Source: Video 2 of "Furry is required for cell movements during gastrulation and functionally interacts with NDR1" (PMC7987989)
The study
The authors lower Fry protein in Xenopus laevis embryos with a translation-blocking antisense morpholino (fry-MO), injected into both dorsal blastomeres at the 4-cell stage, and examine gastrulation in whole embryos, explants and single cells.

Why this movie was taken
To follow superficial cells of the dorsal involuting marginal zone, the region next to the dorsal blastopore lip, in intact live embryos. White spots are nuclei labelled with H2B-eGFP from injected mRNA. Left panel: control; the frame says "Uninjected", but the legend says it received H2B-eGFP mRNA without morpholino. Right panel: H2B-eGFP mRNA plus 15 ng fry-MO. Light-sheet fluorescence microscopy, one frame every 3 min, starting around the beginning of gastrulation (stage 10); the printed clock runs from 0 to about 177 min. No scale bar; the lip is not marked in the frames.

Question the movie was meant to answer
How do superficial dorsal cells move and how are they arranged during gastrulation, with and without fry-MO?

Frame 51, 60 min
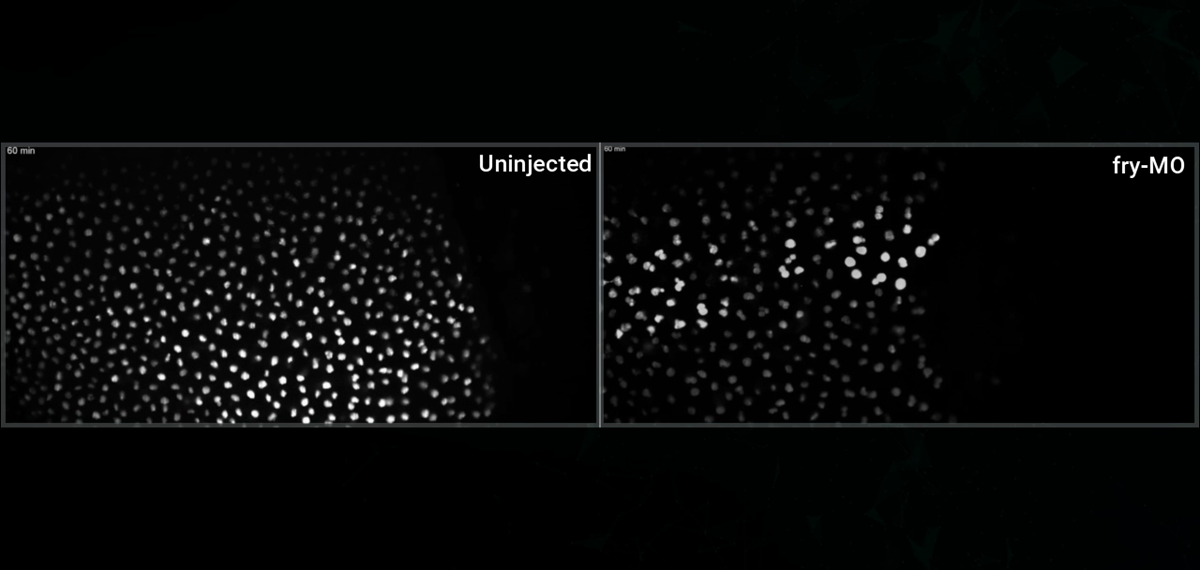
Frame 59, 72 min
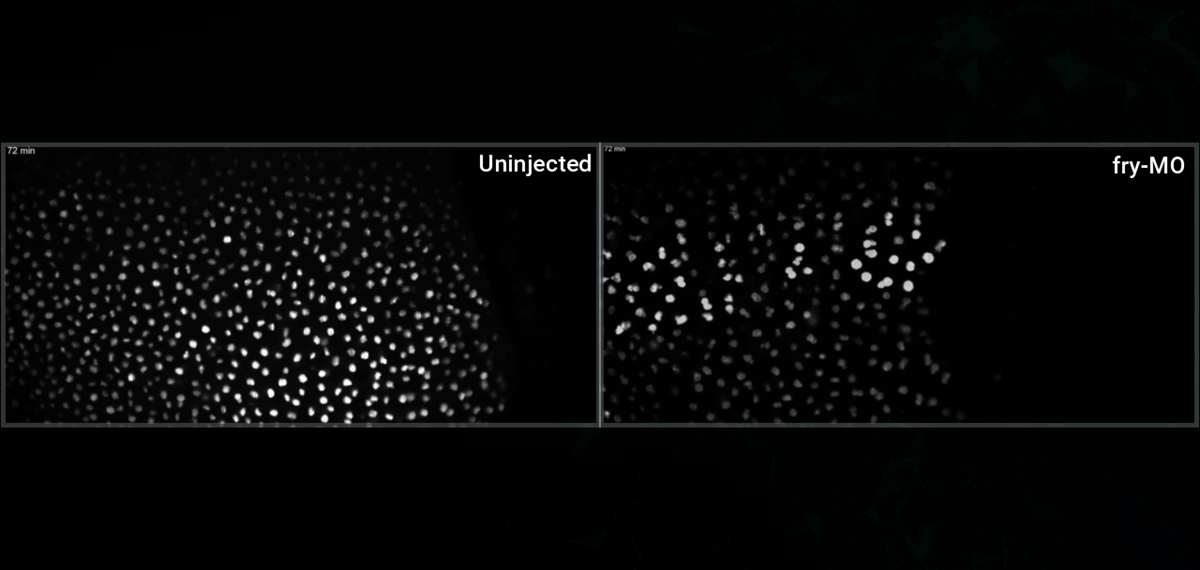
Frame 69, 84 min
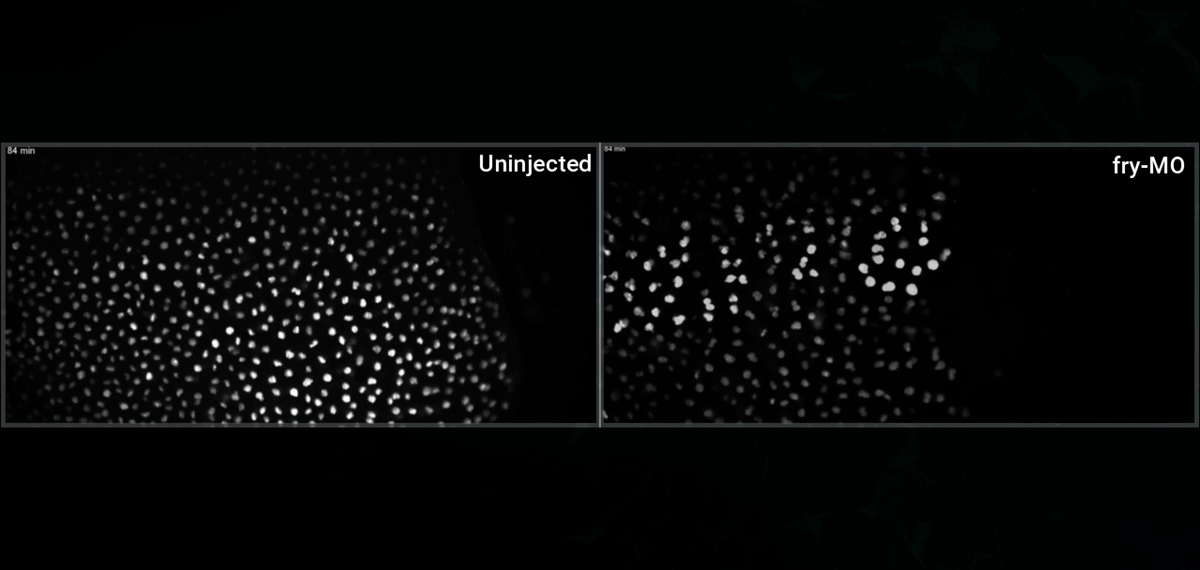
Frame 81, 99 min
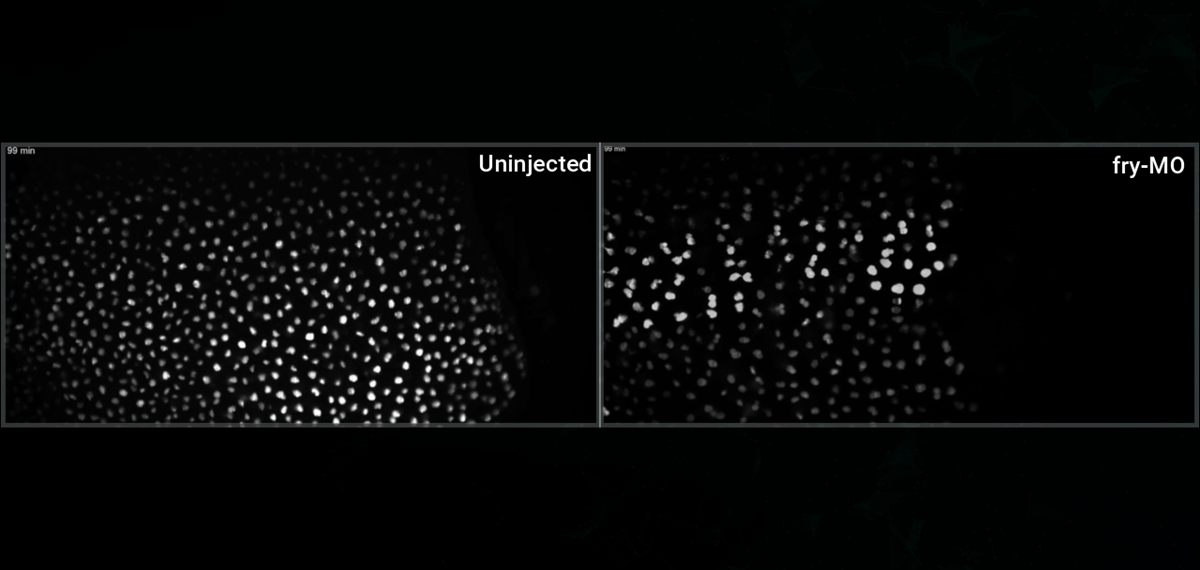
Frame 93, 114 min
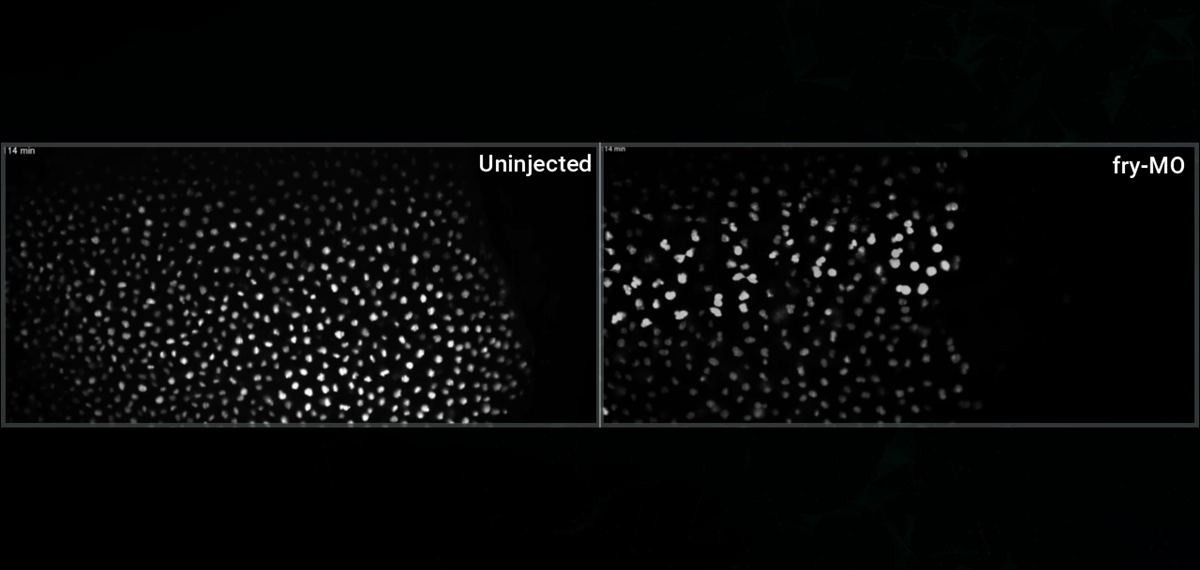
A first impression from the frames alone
Control vegetal cells reverse, converge on the marginal edge and vanish; morphant vegetal cells do not. Seen: control vegetal nuclei first drift the same way as the marginal sheet. From about 72 min they turn back toward it, and several vanish ahead of the sharpening edge by about 111 min while the sheet still flows the opposite way. Morphant vegetal nuclei stay exposed and do not turn back. Established: in Xenopus, vegetal tissue is drawn in as the archenteron forms, and vegetal rotation and bottle cells contribute to early internalization. Inference: loss of Fry may affect lip formation or vegetal internalization, not only dorsal convergence and extension. Only a few faint nuclei carry this, in one embryo per condition.

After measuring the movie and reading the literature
Yolk cells turn back toward the dorsal lip
In one normal frog embryo, eight yolk-side nuclei just outside the advancing dorsal lip move back toward it from about an hour into gastrulation and are lost from view near it, but too few such nuclei are visible in the one embryo with reduced Fry to say that the gene matters for this.

The comparison between control and fry-MO does not hold up as a finding. By one criterion, a track outside the sheet lasting beyond 81 min and ending at least 8 px back, 8 of 15 control nuclei and 1 of 4 morphant nuclei return. That is no significant difference, in one embryo each, and three of the four morphant nuclei lie farther out than where control nuclei were seen to return. The tests needed (matched positions, 3D tracks, more embryos, targeted injection, rescue) cannot be run on this file.

The control behaviour is real. During gastrulation the dorsal marginal sheet moves toward the blastopore lip and rolls in, next to the yolky vegetal cells. Faint nuclei beyond the sheet first drift the same way but more slowly. Four are followed turning at 66-84 min within one track; four more are first detected while returning. They move nearly parallel at about 0.5-1 px/min, and all eight are last seen 10-19 px from the edge, at 99-141 min. Three other nuclei shift back only 3-4 px and four do not return. Twelve tracks end too early to tell. The sheet keeps its speed of about 2 px/min and two near-static specks do not follow, so the embryo has not simply rotated. In one measured case the edge closed 32 px of the gap and the nucleus 22 px, so being covered matters at least as much as turning.

Movie S1 agrees for its single control: yolk drifts slightly ventrally, then turns dorsally from about 150 min while the dorsal lip region still advances. Of its two morphants, one shows a slower dorsalward shift and one almost none near the lip. A small roll of those embryos is not excluded.

The best explanation is known biology: vegetal rotation, contraction of the vegetal surface, bending at the groove and squeezing by the closing ring. Because vegetal surface cells are reported to stay in their epithelium, "vanish" should be read as carried into or covered by the groove. The image is two-dimensional and cannot separate these. The cause is inferred, not tested.

The paper does not describe this turn. It reports slow sheet movement, a blastopore that stays large (Fig. 3), and a cleft of Brachet restricted to the anterior (Fig. 5). These fit delayed or weak internal movements, and leave a vegetal role for Fry possible. The paper's Fig. 4 stacks (N = 5 experiments per condition), tracked beyond the lip, could test it.

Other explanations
1. Whole-embryo rotation or stage drift: about 3% for the light-sheet control. Against: vegetal velocity changes by about -1.2 px/min while the sheet does not change, and the specks do not follow. In Movie S1 a small added roll is not excluded, because yolk and ventral rim move together.

2. Passive covering by the lip only: about 10% as the whole explanation. Against: 8 nuclei move backward in the image. For: in the one measured case the edge closed more of the gap (32 versus 22 px), and 7 of 15 nuclei did not clearly return.

3. The yolk mass shifts dorsalward when the lateral and ventral lip closes: about 40% as a substantial contributor. For: in the Movie S1 control, yolk and ventral rim move together from about 150 min. Not separable here from vegetal rotation.

4. Loss of detection: unlikely for the 8 control endings, all within 10-19 px of the edge; the two best-followed nuclei brighten threefold or more first. It does explain the 12 control and several morphant tracks lost early.

5. Control-morphant difference is chance, delay, position or sparse label: about 75%. For: p about 0.33, 3 of 4 morphant nuclei too distant, sheet at under half of control px speed, one Movie S1 morphant does shift dorsally.

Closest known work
Nearest: PMC5589415 (Wen & Winklbauer 2017; passages opened). Same: vegetal endoderm internalisation by vegetal rotation, moderate vegetal surface constriction and upward bending of its margin. It cites Keller 1978 that vegetal surface cells do not ingress. Differs: sagittal explants, no Fry, and no outward-then-back surface tracks in the passages read.

PMC9064293 (2022; passages opened). Same: vegetal rotation contracts the exterior yolk surface and marginal-zone convergence pushes yolk inward; ventralised embryos involute late, possibly from reduced vegetal rotation. Differs: marginal-zone focus, no Fry.

PMC5896886 (Shook 2018; passages opened). Same: dorsal lip advances over vegetal endoderm faster than ventral. Differs: no vegetal tracks in the passages read.

PMC4402005 (passages opened): vegetal-rotation-like movement in forming Brachet's cleft; not surface yolk motion.

Ewald 2004 (Dishevelled) and Keller 1978 were seen only as citations, not opened.

Left as new: only the single-nucleus record of the turn in a living control embryo, and an untested possible link to Fry.

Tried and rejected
- Rotation or drift as the cause: rejected for the light-sheet control.
- Duplicated or spliced frames: duplicates removed, clock complete.
- Bleaching: rejected for the two best-followed nuclei.
- "Control vegetal cells" as a whole turn back: narrowed to 8 of 15 testable tracks, with out-and-back in one track for 4.
- "Morphant vegetal cells do not turn back": not supported as a difference (1 of 4 by the same criterion, p about 0.33, positions unmatched).
- Converging from several sides: rejected, motion is nearly parallel.
- A first edge threshold was erratic and was replaced.
- Not possible here: 3D tracks, position-matched morphant nuclei, more embryos, dorso-vegetal versus dorso-animal injection, rescue.
- Literature searches returned no tracked surface turn-back and no vegetal Fry phenotype in titles and openings.

